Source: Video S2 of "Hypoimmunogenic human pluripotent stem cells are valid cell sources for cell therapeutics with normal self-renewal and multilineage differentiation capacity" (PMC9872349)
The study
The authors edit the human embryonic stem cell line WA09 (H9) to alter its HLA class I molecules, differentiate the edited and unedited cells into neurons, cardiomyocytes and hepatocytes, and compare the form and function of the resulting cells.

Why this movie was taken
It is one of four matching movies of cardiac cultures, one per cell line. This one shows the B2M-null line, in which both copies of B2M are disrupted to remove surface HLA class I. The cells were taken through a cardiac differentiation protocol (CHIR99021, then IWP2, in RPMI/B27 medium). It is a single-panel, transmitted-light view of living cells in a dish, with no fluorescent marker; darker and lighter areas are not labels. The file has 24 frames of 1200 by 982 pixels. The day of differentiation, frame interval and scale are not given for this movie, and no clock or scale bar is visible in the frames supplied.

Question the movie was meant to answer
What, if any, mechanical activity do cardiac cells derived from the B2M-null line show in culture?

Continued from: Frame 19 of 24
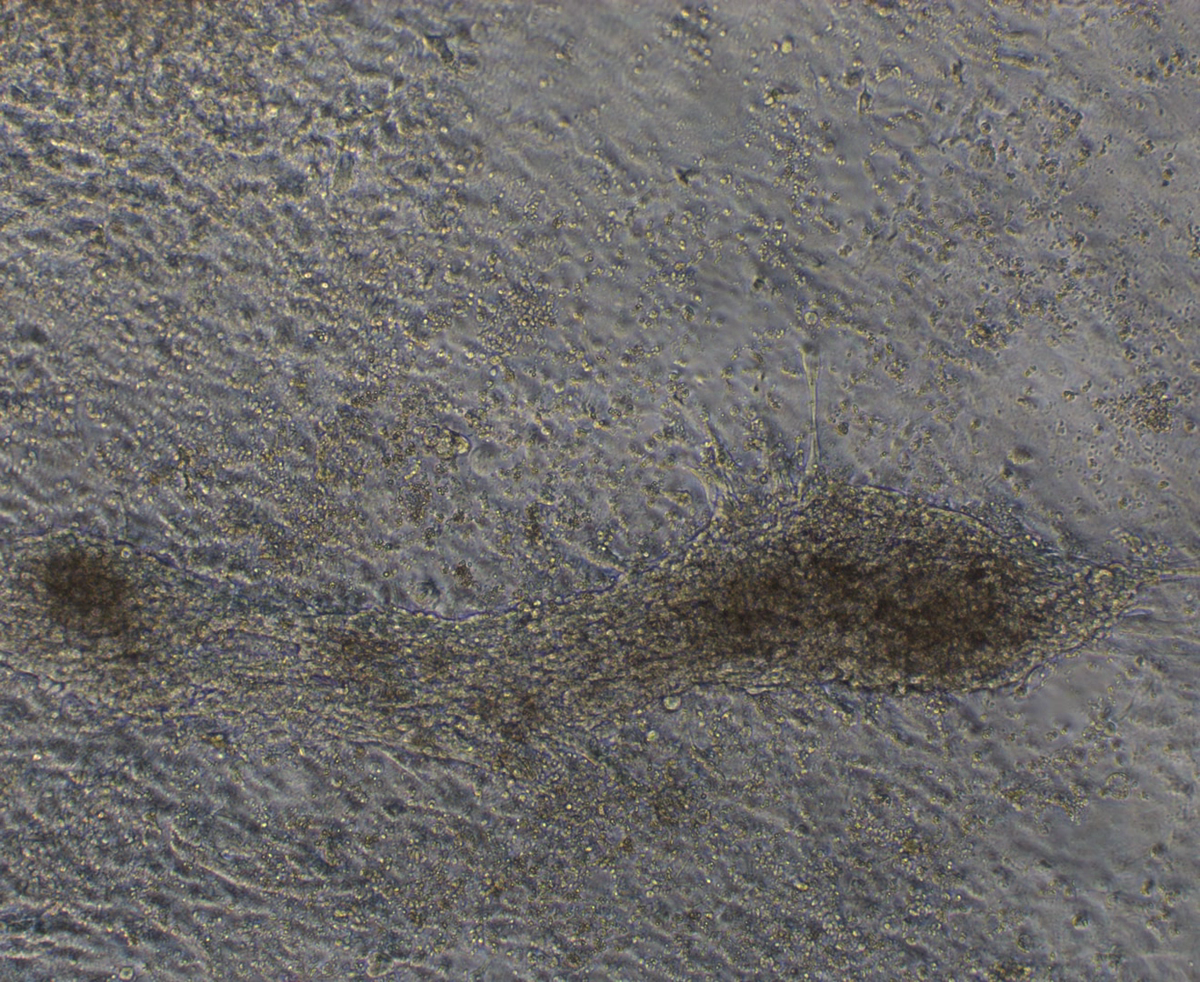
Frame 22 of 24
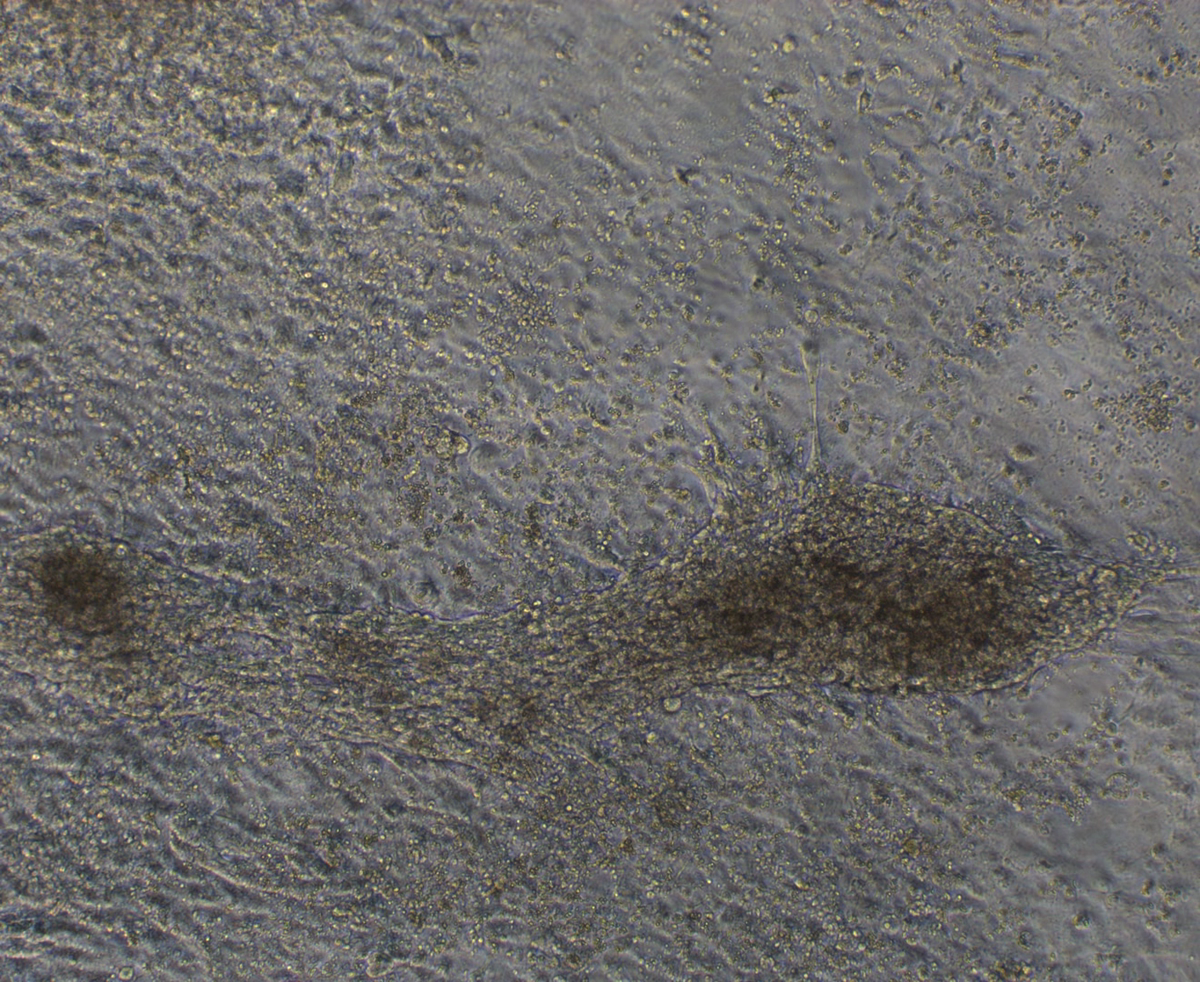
The cord relaxes, rests briefly and then contracts again. Recoil from the large contraction is essentially complete between frames 19 and 20: the large mass loses its sharp upper border, the smaller mass settles back away from the bridge, and the tapered tip extends outward. The tissue rests through frame 21. By frame 22 it is drawn in once more, with the tip and smaller mass converging, the large mass's upper border sharp again and both cores darker. The span from smaller mass to tip shortens by about 0.6%, less than half the excursion at frame 19, while the distant sheet stays nearly fixed.

Full recoil before the second pull makes this a new beat rather than incomplete relaxation. Calcium was probably cleared and then released again, so that actin and myosin disengaged and re-engaged while stretched matrix and neighbours restored the resting shape between.

Only three frames separate these two contractions, against seven for each of the preceding gaps. Pacemaking may be variable, or beats may have fallen between frames during the longer gaps. Repeated, self-reversing contraction strongly supports spontaneous cardiomyocyte beating without B2M, but neither rate nor regularity can be judged.

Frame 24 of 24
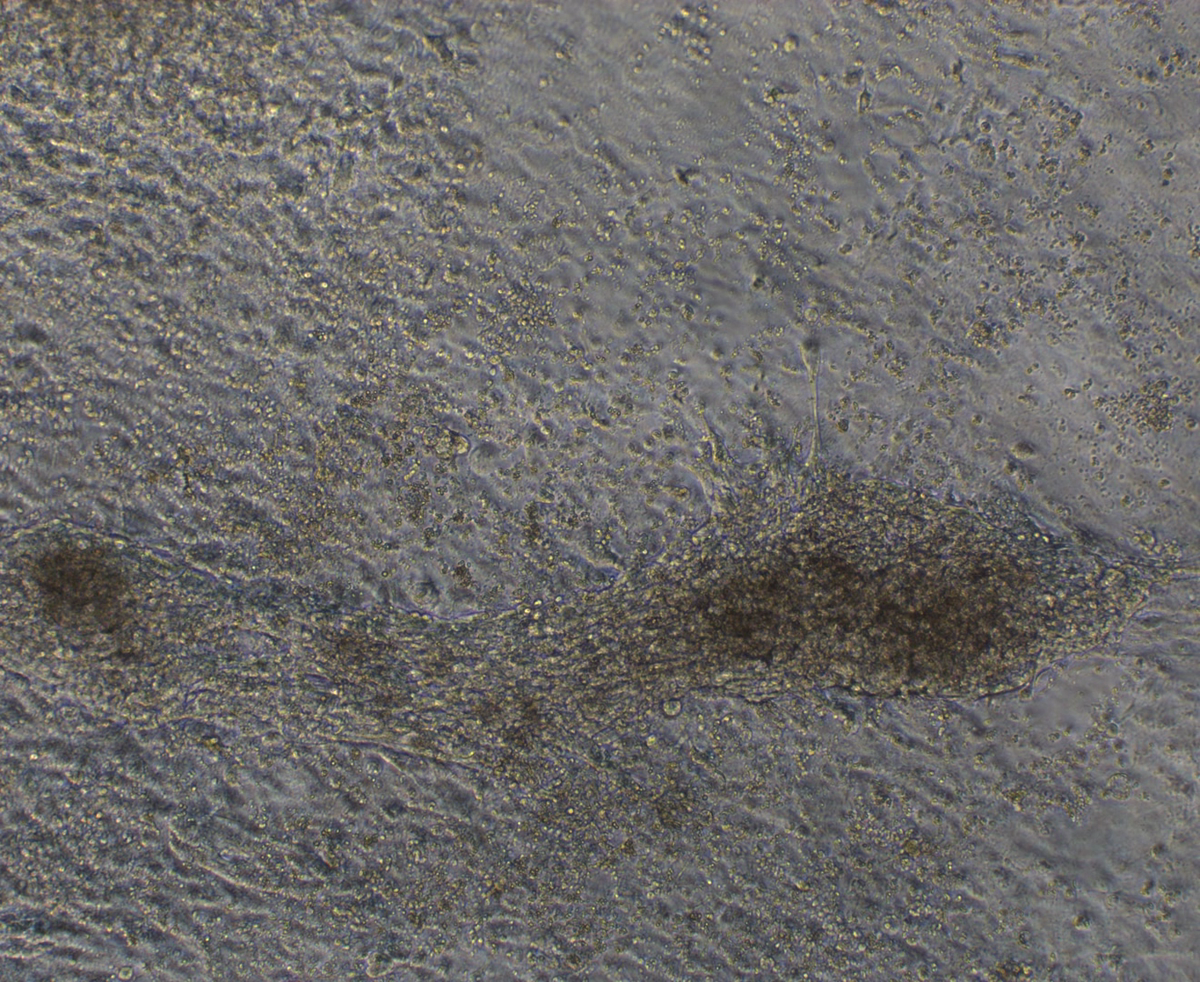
The cord relaxes again: nearly all of the recoil comes between frames 22 and 23, with no further change by frame 24. The smaller mass moves back away from the large one, the tapered tip extends, the bridge lengthens and the large mass's crisp upper border softens, matching the earlier releases. The distant sheet barely moves, while cells next to the cord are let go by a smaller amount.

The recoil probably reflects calcium clearance and myosin release, aided by stretched neighbours and matrix. The cord returns to nearly the same resting shape as before the contraction, so the shortening is elastic and reversible rather than a lasting rearrangement.

Across the movie, the B2M-null culture shows repeated, reversible contraction centred on the cord, caught at frames 1, 5, 12 to 13, 19 and 22 and best explained by spontaneously beating cardiomyocytes. Surface HLA class I therefore appears dispensable for beating, but rate, regularity, force and equivalence to unedited cells are not established here.

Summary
The B2M-null culture contains a thick cord joining two dense masses, anchored by slender processes and set in a thinner cell sheet. The cord behaves like spontaneously active heart muscle: the smaller mass and tapered tip converge, the bridge shortens, the anchoring processes are pulled in, and then everything recoils. The cord is contracted at frame 1 and recoils by frame 2. It twitches weakly at frame 5, contracts at frame 12 with half-relaxation by frame 13 and rest by frame 14, contracts most at frame 19 with recoil by frame 20, and contracts again at frame 22 with recoil by frame 23. Shortening from smaller mass to tip ranges from about 0.1% to 1.4%. A small step between frames 8 and 9 moves the whole field and is not a beat. Times are frame numbers only, because the interval is unknown.

In other cardiomyocytes, depolarization admits calcium, which triggers further release and engages actin and myosin; gap junctions spread excitation, and calcium clearance permits relaxation. That mechanism probably works here, although this movie shows only the movement. Elastic neighbours and matrix probably help the cord recoil.

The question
The B2M-null cardiac culture shows repeated, self-reversing contraction centred on the cord, best explained by spontaneously beating cardiomyocytes. Five contracted phases are caught, four of them with both the inward pull and the recoil in view. Inward movement from both ends, with a nearly still distant sheet, argues against dish drift.

The movie clearly answers whether there is mechanical activity, but only partly describes it. It gives no rate, force or reliable measure of regularity, and does not prove cell identity or loss of surface HLA class I. If the knockout is as described, B2M is not required for beating. The matching unedited culture also shows repeated, self-reversing movement, but one differently shaped field per line, with unknown timing, cannot establish equivalence.

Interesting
First, contractions are spaced unevenly, at about 4, 7, 7 and 3 frames. Pacemaking may be variable, as beat-rate variability is measured in stem-cell-derived cardiomyocytes [PMC6773847], or short beats may have been missed in the longer gaps. My confidence in a real irregularity is low; fast timed video with calcium or voltage imaging, across all four lines, would test it.

Second, shortening centres on the cord, and the adjoining sheet moves toward it by less while distant cells hardly move. Cardiomyocytes may be concentrated in the cord, with mainly non-muscle cells tugged passively in the sheet, or firm attachment may hide weak contraction there. I am confident of the localization but only moderately of its cause. Cardiac troponin T and fibroblast-marker staining plus traction-force microscopy would separate these.

Third, contractions differ in size: the excursion at frame 19 is more than twice that at frames 12 and 22, and frame 5 is far weaker. These may be different phases of similar beats, unequal contraction strength or incomplete recruitment of the cord. Frame 13, caught halfway through relaxation, shows that sampling phase alone can halve the apparent size, so my confidence in real differences in strength is low to moderate. Fast displacement mapping with calcium imaging, before and after gap-junction block, would distinguish them.

